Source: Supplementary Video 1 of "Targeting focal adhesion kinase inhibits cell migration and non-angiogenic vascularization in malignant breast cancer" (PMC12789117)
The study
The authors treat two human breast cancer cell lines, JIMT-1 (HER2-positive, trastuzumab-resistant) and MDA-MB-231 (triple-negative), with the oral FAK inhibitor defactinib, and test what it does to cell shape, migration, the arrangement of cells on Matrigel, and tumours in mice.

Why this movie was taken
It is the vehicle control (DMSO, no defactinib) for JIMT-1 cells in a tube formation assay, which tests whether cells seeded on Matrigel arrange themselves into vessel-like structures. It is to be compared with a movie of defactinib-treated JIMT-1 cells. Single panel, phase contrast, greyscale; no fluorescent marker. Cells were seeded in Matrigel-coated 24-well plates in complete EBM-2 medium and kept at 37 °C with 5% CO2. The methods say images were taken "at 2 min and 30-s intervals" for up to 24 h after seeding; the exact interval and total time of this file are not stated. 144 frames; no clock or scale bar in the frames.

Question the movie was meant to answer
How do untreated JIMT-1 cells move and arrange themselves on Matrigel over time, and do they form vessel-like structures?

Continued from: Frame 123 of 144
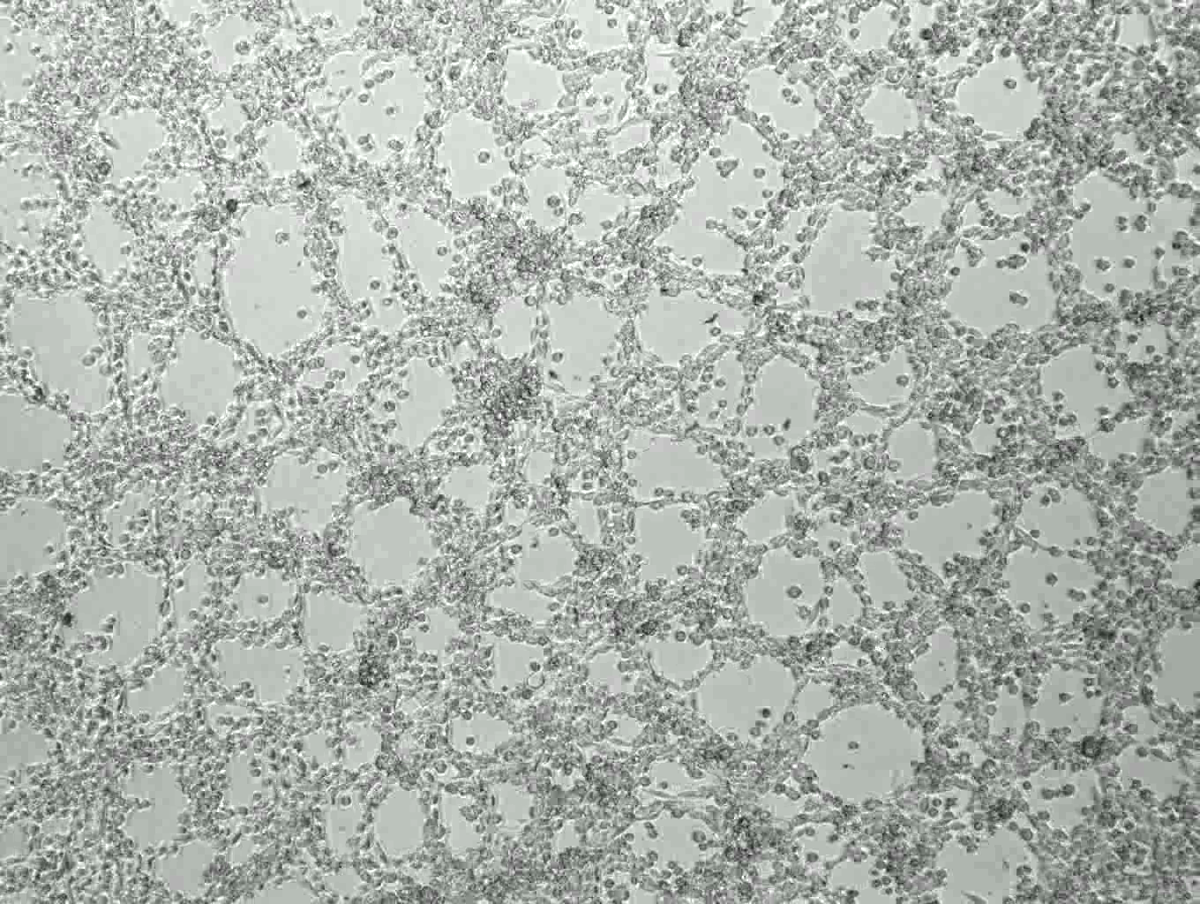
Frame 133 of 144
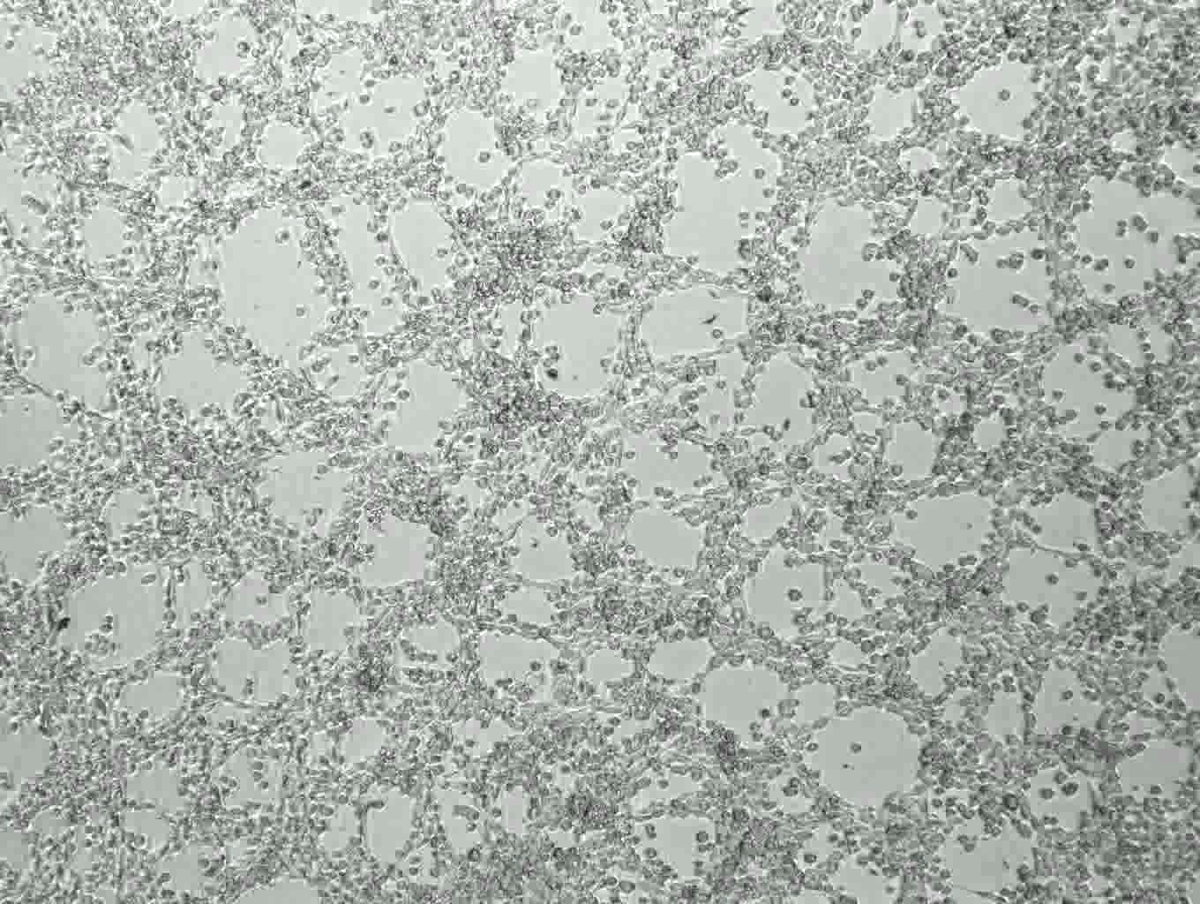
The JIMT-1 cells are filling in small gaps and thickening cords, so the network becomes denser while its large spaces survive. In the crowded centre, a thin strand between two spaces gains cells step by step until it is several cells wide, the narrow gap beside it closes, and the round space nearby shrinks and loses its smooth outline. Cells probably crawl in from the adjoining heaps along the gel and neighbouring cells. Division could add to them, but none is resolved. In other carcinoma cells on Matrigel, myosin-driven contraction keeps enlarging the spaces for about a day (PMC6834294); here spreading or filling now outweighs it.

Elsewhere the rims still pull: the space holding the dark fixed particle becomes a clean-edged oval, and the near-circular peripheral space barely changes.

Some dark knots along cords fade and the central heaps look looser, as expected of temporarily packed cells, although softer focus contributes. The knot at the corner of the particle's space persists, however, and a small dark body becomes distinct inside the central space, so dying cells or debris remain possible. The pattern is now a broad-stranded mesh, still without evidence of lumens.

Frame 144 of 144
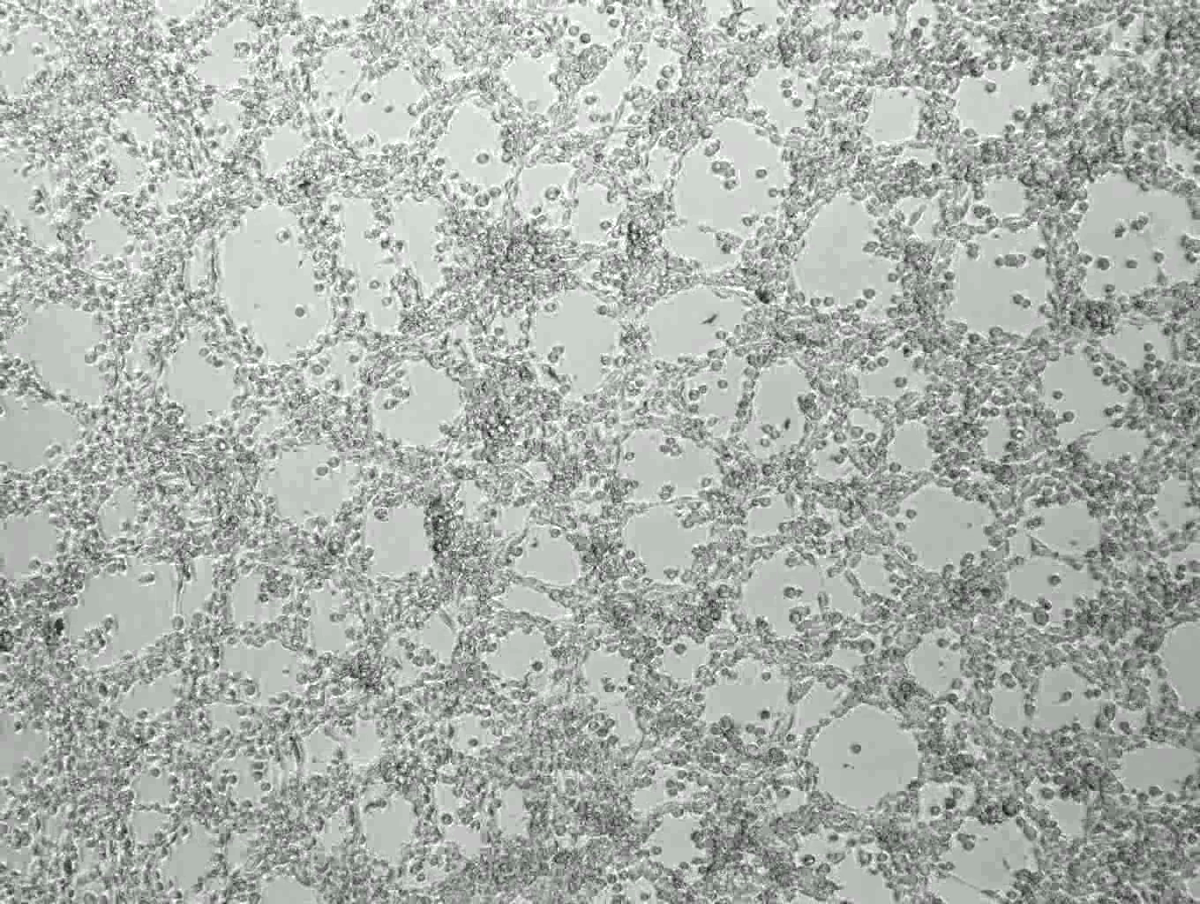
The JIMT-1 cells end the movie still remodelling, packing some junctions tightly while keeping a broad-stranded mesh whose small spaces go on closing. Below the central heaps, cells along the rim of one space draw together step by step into a narrow, dark, elongated knot, and that rim straightens and sharpens. Actomyosin contraction across cell–cell contacts probably compacts them, though dying cells could add to the darkness. The existing knot beside the space holding the fixed particle also darkens again, so the loosening in the last note was not a lasting turn away from aggregation.

Above that space, in the last few frames, cells and a thin process begin to form a strand across the lower end of a large opening, leaving a rounder chamber. Toward the crowded flank, smaller spaces shrink as cells move in, while the near-circular peripheral space hardly changes.

Untreated JIMT-1 cells thus build a persistent, vessel-like pattern in plan view, mixed with aggregates, and then partly fill it in instead of opening it further. Lumens are not shown, and FAK's role requires the defactinib comparison.

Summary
JIMT-1 cells on Matrigel turn an even scatter into a shared mesh, probably by gripping the gel through integrins, pulling with actomyosin and holding neighbours through cell–cell adhesion. Times are given as frames because the interval is not stated. At frame 1 nearly all cells are round and separate. By frame 13 they gather into short chains, and by frames 20–30 elongated cells and cell clumps enclose rounded bare spaces. Bare area rises steeply to about frame 50 and stays near its peak, roughly a fifth of the field, at frames 60–95. The overall layout largely holds while links turn over: bridges break (frame 88), re-form (97), break again (106) and are rebuilt (114). From about frame 98 the trend reverses: strands broaden, small spaces close, and by frame 144 bare area has fallen by about a quarter at matched focus, with spaces down from about 85 to 60. Larger spaces survive, one becoming nearly circular by frame 114. Dense knots come and go, though at least one persists. Neither tension nor FAK activity was measured.

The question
Partly answered. Untreated JIMT-1 cells do rearrange into a connected, vessel-like pattern in plan view: scattered at frame 1, meshed by frame 30, and still meshed at frames 69, 106 and 144. They move mainly as linked groups, drawing into strands, closing around spaces and exchanging bridges, while some isolated cells hardly move. JIMT-1 cells are already reported to form tubes on Matrigel with angiogenic growth factors, a tube being counted as a line of cells linking two nodes (PMC6683360); many strands here fit that. However, they are often broad and end in multicellular heaps, and phase contrast shows no lumen, so true tubes are not demonstrated. Crowding prevents reliable tracking of single cells, and actual speeds cannot be given. In the companion movie with 5 µM defactinib, cells gather later (chains by about frame 30), bare area keeps growing to the end, and most cells finish in isolated clumps with only a few thick cords. That fits a need for FAK in staying connected, as does the finding that FAK knockdown turns MDA-MB-231 networks into aggregates (PMC13362414), but it is one movie per condition and seeding was not precisely matched.

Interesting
1. The spaces stop growing and then shrink, whereas in A431 carcinoma cells they keep enlarging for about a day, driven by myosin II (PMC6834294). Cells may divide, spread or leave the heaps, or contractility may fall. I am confident of the reversal, not of its cause. Test with nuclear labels to count cells, a proliferation block and a myosin activity reporter.

2. A central bridge repeatedly breaks and is rebuilt at nearly the same site (frames 88–114). Remnant cells or remodelled matrix may mark a preferred path. The recurrence is clear; the cause is a guess. Test by imaging labelled matrix and sparsely labelled cells, then cutting bridges with a laser.

3. Some round cells stay isolated inside spaces while linked neighbours rearrange, although others join the rims. Contact may promote movement, or stragglers may adhere weakly or be dying. Test with a viability dye, single-cell tracking and E-cadherin blockade.

4. The large dark particle in the crowded flank shifts outward by about five cell diameters, mostly before frame 60, while the speck in the peripheral space moves less than one from frame 24 on. Cells may tow debris or deform the gel locally. Test with beads embedded in the Matrigel and myosin inhibition.

